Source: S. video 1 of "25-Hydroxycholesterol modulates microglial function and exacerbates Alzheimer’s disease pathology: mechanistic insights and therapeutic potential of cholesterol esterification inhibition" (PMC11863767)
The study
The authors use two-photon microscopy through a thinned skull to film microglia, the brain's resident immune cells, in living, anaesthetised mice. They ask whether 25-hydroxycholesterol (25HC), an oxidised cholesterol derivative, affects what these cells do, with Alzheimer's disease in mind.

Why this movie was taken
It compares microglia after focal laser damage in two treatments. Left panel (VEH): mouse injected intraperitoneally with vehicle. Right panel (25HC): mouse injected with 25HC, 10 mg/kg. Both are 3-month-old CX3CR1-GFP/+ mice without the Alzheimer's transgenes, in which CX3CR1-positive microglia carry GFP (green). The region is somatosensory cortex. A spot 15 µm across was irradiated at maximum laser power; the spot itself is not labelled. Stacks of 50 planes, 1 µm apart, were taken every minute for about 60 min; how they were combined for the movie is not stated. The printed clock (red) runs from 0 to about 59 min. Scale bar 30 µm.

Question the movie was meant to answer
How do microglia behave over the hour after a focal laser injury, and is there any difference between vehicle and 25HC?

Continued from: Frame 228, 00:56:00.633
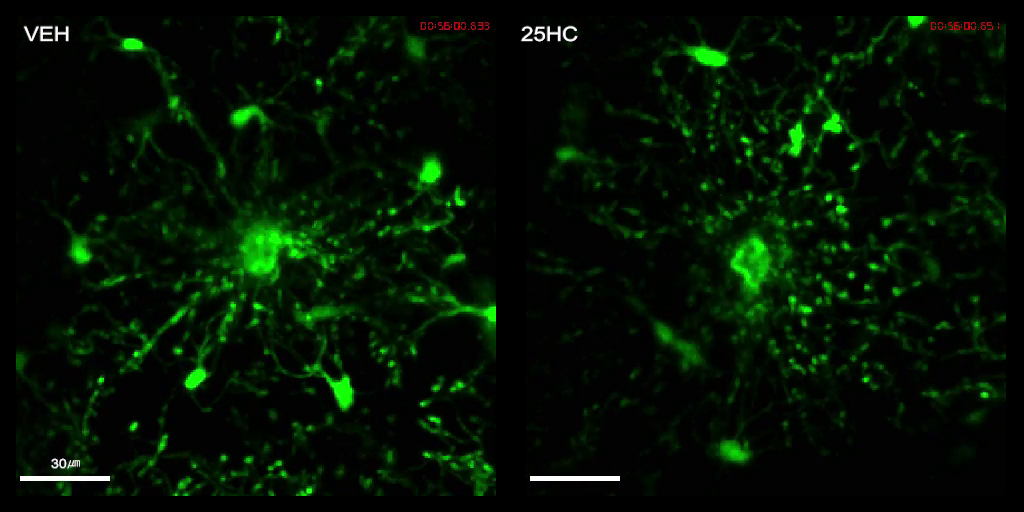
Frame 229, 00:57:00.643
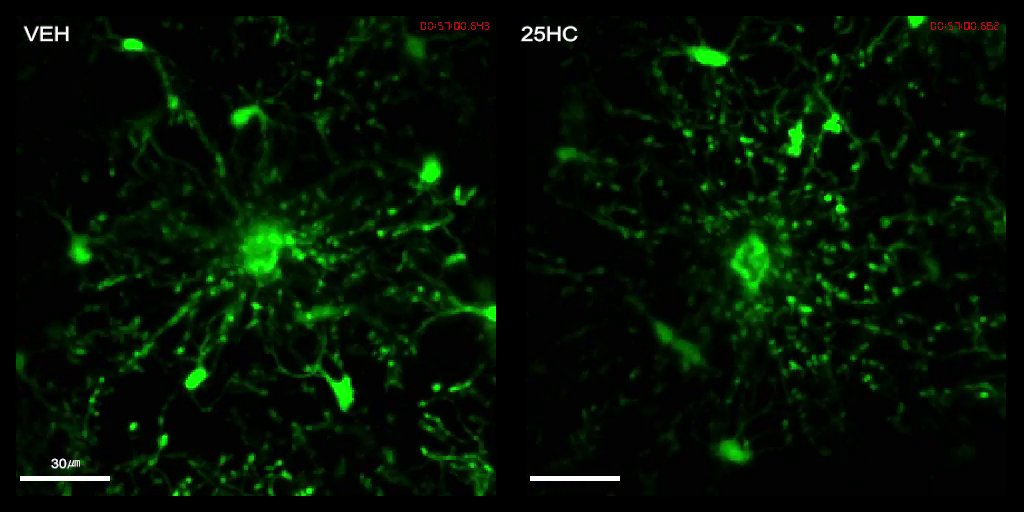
Microglia in both mice keep their barriers in place while their fine tips go on rearranging. In the vehicle mouse, the dense beads on the pouch's right side spread into smaller, more separated ones, another reversal in form with no net gain at the wall. The main shafts of the lower-right cell and of the cell at the right edge hold their course.

Farther out, an L-shaped process below the upper-right soma looks V-shaped as an arm about 5 µm long, pointing away from the lesion, brightens. That arm is not new: it was visible at the same place a few minutes earlier and had only dimmed. It is probably a standing branch moving in and out of the captured depth or changing its GFP content, rather than a fresh extension, so not every branch here is oriented to the injury.

The 25HC microglia retain a folded rim with a darker core, and the rod beside the upper-right soma stays put. Neither barrier gains on the other.

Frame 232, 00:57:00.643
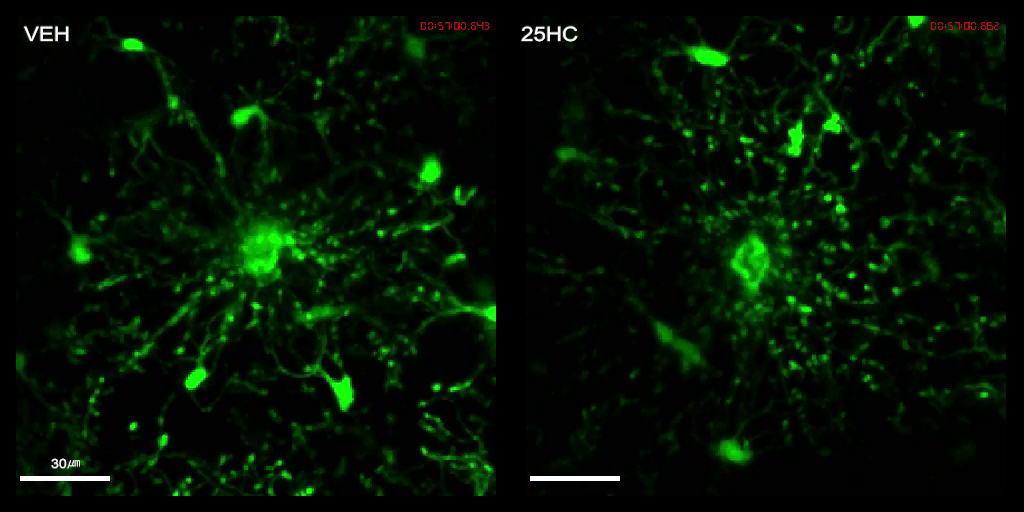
Neither the vehicle nor the 25HC microglia can be judged to have changed: the printed clock stays at 57 min and every soma, process and barrier is the same, so this is one time point held on view. It says nothing about whether the barriers are stable.

The held view does show that the vehicle barrier is uneven. GFP is strongest along its base and at its upper right, where a short hooked arm runs out to meet the beads, with a somewhat dimmer region between. Processes have probably piled up most thickly on those sides, so my description of this pouch as simply "filled" was too uniform. The contrast with the 25HC mouse's folded rim and darker core is therefore one of degree. How much the vehicle core dims also depends on how the depths were combined, which is not stated.

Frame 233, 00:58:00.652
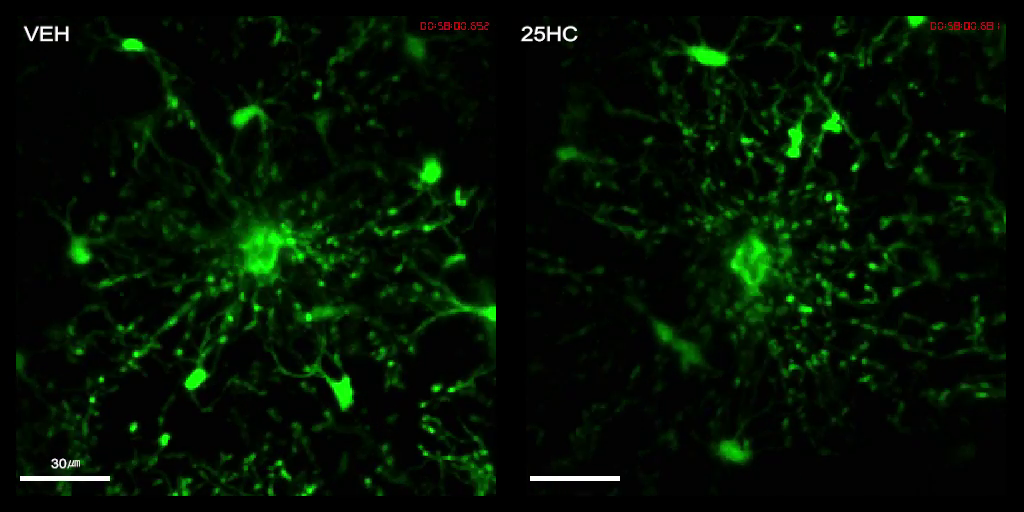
Somata and barrier positions hold in both mice while fine tips keep changing shape. In the vehicle mouse, the outward arm of the V-shaped process below the upper-right soma dims again but can still be made out, leaving an L as the bright part. An arm that brightens and fades in place is better explained by small shifts in captured depth, or by GFP moving within it, than by a probe extended and withdrawn.

Right of the vehicle pouch, some separate beads now lie along a thin strand running to the wall, again without visible growth of the barrier on that side. The lower-right cell's lesion-facing shafts and the lower-left cell's looping rear process persist, so branch shafts outlast their tips.

The 25HC microglia keep a folded rim around a darker core. The rod beside the upper-right soma narrows at its middle into a dumbbell without travelling, consistent with a remodelling process.

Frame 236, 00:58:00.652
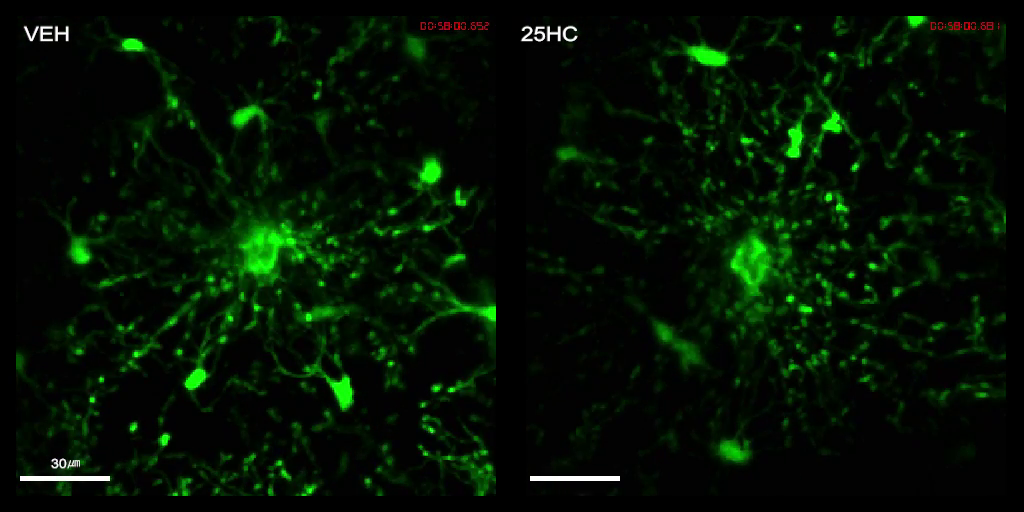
Neither the vehicle nor the 25HC microglia can be judged to have changed: the printed clock stays at 58 min and every soma, process and barrier is the same, so this is one time point held on view. It gives no further evidence that the barriers are stable or that recruitment has stopped.

The held view does show that the lower-right vehicle cell does not reach the lesion by a single straight route. Its thick trunk forks just beyond the soma, and the two main branches bow apart around an unlabelled space roughly 10-12 µm wide before turning toward the pouch. That space is probably occupied by something without GFP, such as a neuronal cell body or a small vessel, though a gap between processes at different depths could look the same. Tissue layout, as well as the damage signal, may therefore shape the paths these branches take.

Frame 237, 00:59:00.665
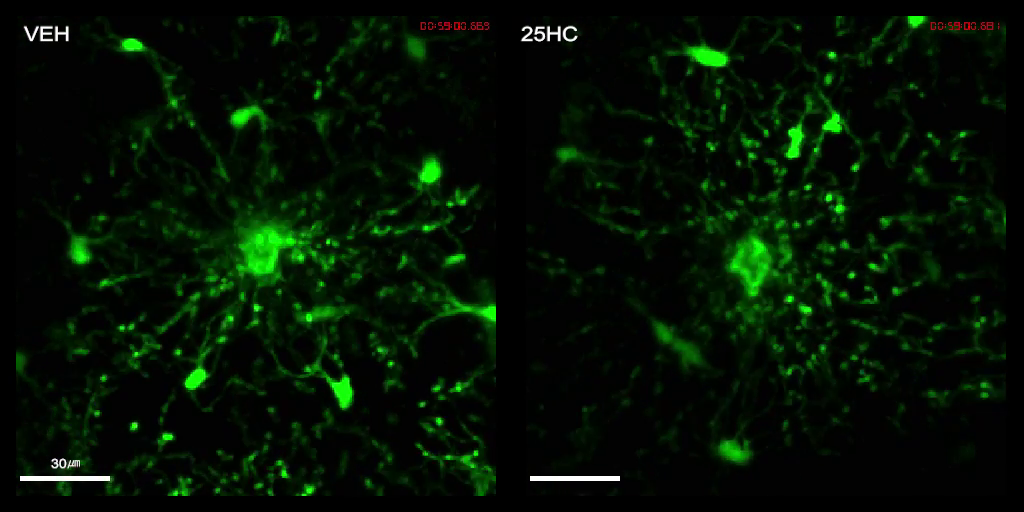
Microglia in both mice end the hour with somata, main shafts and pouch outlines holding while tips keep changing form. In the vehicle mouse, the L-shaped process below the upper-right soma is dimmer but still there, its outward arm is visible again, and a separate bead lies beside it. The structure is therefore a lasting branch whose parts vary in brightness, not a brief probe. The lower-right cell's branches still bow around the same unlabelled space, as expected if something solid occupies it.

The 25HC microglia keep a folded rim around a darker core, and the dumbbell-shaped process stays put.

Over the hour, microglia in both mice directed processes to the injury, enclosed it, and kept adding processes around the barrier, almost entirely without moving their somata. The 25HC response closed roughly 7-8 min later and stayed less filled. Its front advanced at about the same speed but had farther to go, which accounts for most of the delay. Weaker accumulation fits the rest, but one field per treatment, with unequal starting arbors, cannot assign the difference to 25HC.

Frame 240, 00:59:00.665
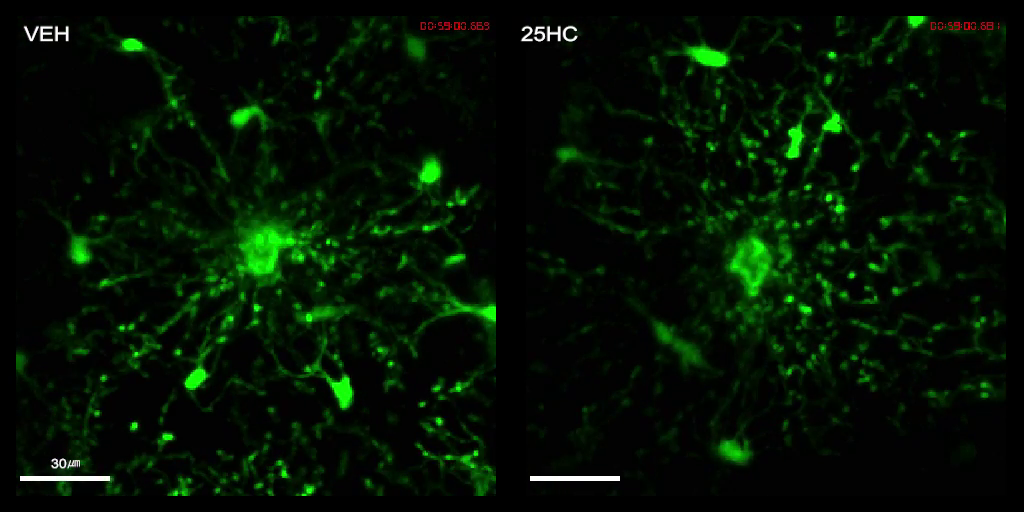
Neither the vehicle nor the 25HC microglia can be judged to have changed: the printed clock stays at 59 min and every soma, process and barrier is the same, so this is the final time point held on view. It adds no evidence that the barriers are stable.

The held view does show that the response has not been stood down after an hour. Vehicle microglia still surround their pouch with a radial crown of branches and beads, and the cells below it keep their thick shafts facing the lesion. The 25HC microglia likewise keep beaded processes gathered around their folded rim, most densely above and to the right. Neither population has returned to the many-directional arbors seen at the start. Probably some guidance signal persists, or contact with the damage holds the branches in place; without a purine or P2Y12 readout, the movie cannot separate these.

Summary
Microglia survey the cortex with motile branches while their somata stay put. Laser damage redirects those branches; in other studies the guide is largely ATP/ADP acting through P2Y12, whose loss impairs and delays convergence in vivo (PMC7769883); it is not measured here. At 0 min, cells in both mice have arbors running in many directions, outside a nearly bare zone around the lesion that is wider in the 25HC mouse (25-30 µm in radius against about 20 µm). Bulbous tips then close in at roughly 1.5-2 µm/min in both. Vehicle processes form a cup by about 13 min and a nearly closed pouch by 18-19 min. The 25HC processes form an arc at 15-16 min and a closed rim by 26-27 min. Both barriers are close to the 15 µm irradiated spot and their outlines change little afterwards, but recruitment goes on: GFP in the shell just outside rises about threefold in the vehicle mouse (19-59 min) and more than doubles in the 25HC mouse (32-59 min). The vehicle core fills, unevenly, by about 40 min. The 25HC core fills partly, mostly between 28 and 47 min, inside a rim that stays angular and later folds. Supply comes along beaded processes, including an upper-left vehicle branch that advances about 25 µm from 25 min on. Vehicle somata shift about 3-5 µm, mostly together, which fits tissue drift; only the lower-right cell's rear moves further, about 4 µm toward the lesion after 40 min.

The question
The movie answers the first part clearly: microglia in both mice extend processes toward the injury within minutes, enclose it, and keep adding to the barrier for the hour, almost without soma movement (frames at 0, 7, 19, 32 and 59 min).

It answers the second part only partly. The 25HC response closes roughly 7-8 min later and ends with a less filled barrier (19, 32, 40 and 59 min). About 5 min of that lag is already present when the tips arrive, and the fronts move at similar speeds, so a longer path explains most of it and slower outgrowth is not supported. Weaker accumulation at the barrier remains possible. In the study's other movies, a second vehicle field forms its pouch at about 14-19 min and a second 25HC field closes its ring at about 20-24 min, the same direction. However, this movie is one field per treatment, the 25HC field began with fewer and more distant processes, and lesion strength and depth are unverified. The difference is visible; its cause is not established.

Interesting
Thick process segments near somata break into beaded streams (vehicle, about 25-32 min), stretch about 10 µm toward the lesion (vehicle rod, 40-47 min) or shift their contents forward by about 8 µm (25HC rod, 47-54 min). They could be stores of membrane and cytoplasm feeding outgrowth. Moderately sure the vehicle ones are processes, less sure of the 25HC rod, which could be an arriving cell; unsure of function. Test: sparse membrane and nuclear labelling with fast imaging, and actin or microtubule inhibition.

Vehicle cells below the lesion thin their rear branches as lesion-facing ones thicken, leaving dark tissue behind them at 55-59 min, and the lower-right cell body narrows or shifts toward the lesion. Responding may cost local surveillance. Fairly sure of the polarisation, unsure of the cost, since dim branches could be missed. Test: trace whole arbors in three dimensions, then make a second lesion behind the responders.

A soma-like body in the 25HC mouse appears at about 6 min, travels about 15 µm by 12 min, returns at up to 7 µm/min, and is gone by 15 min. It could be a CX3CR1-positive monocyte. Low confidence in identity. Test: CCR2 reporter, vessel dye, and uninjured controls.

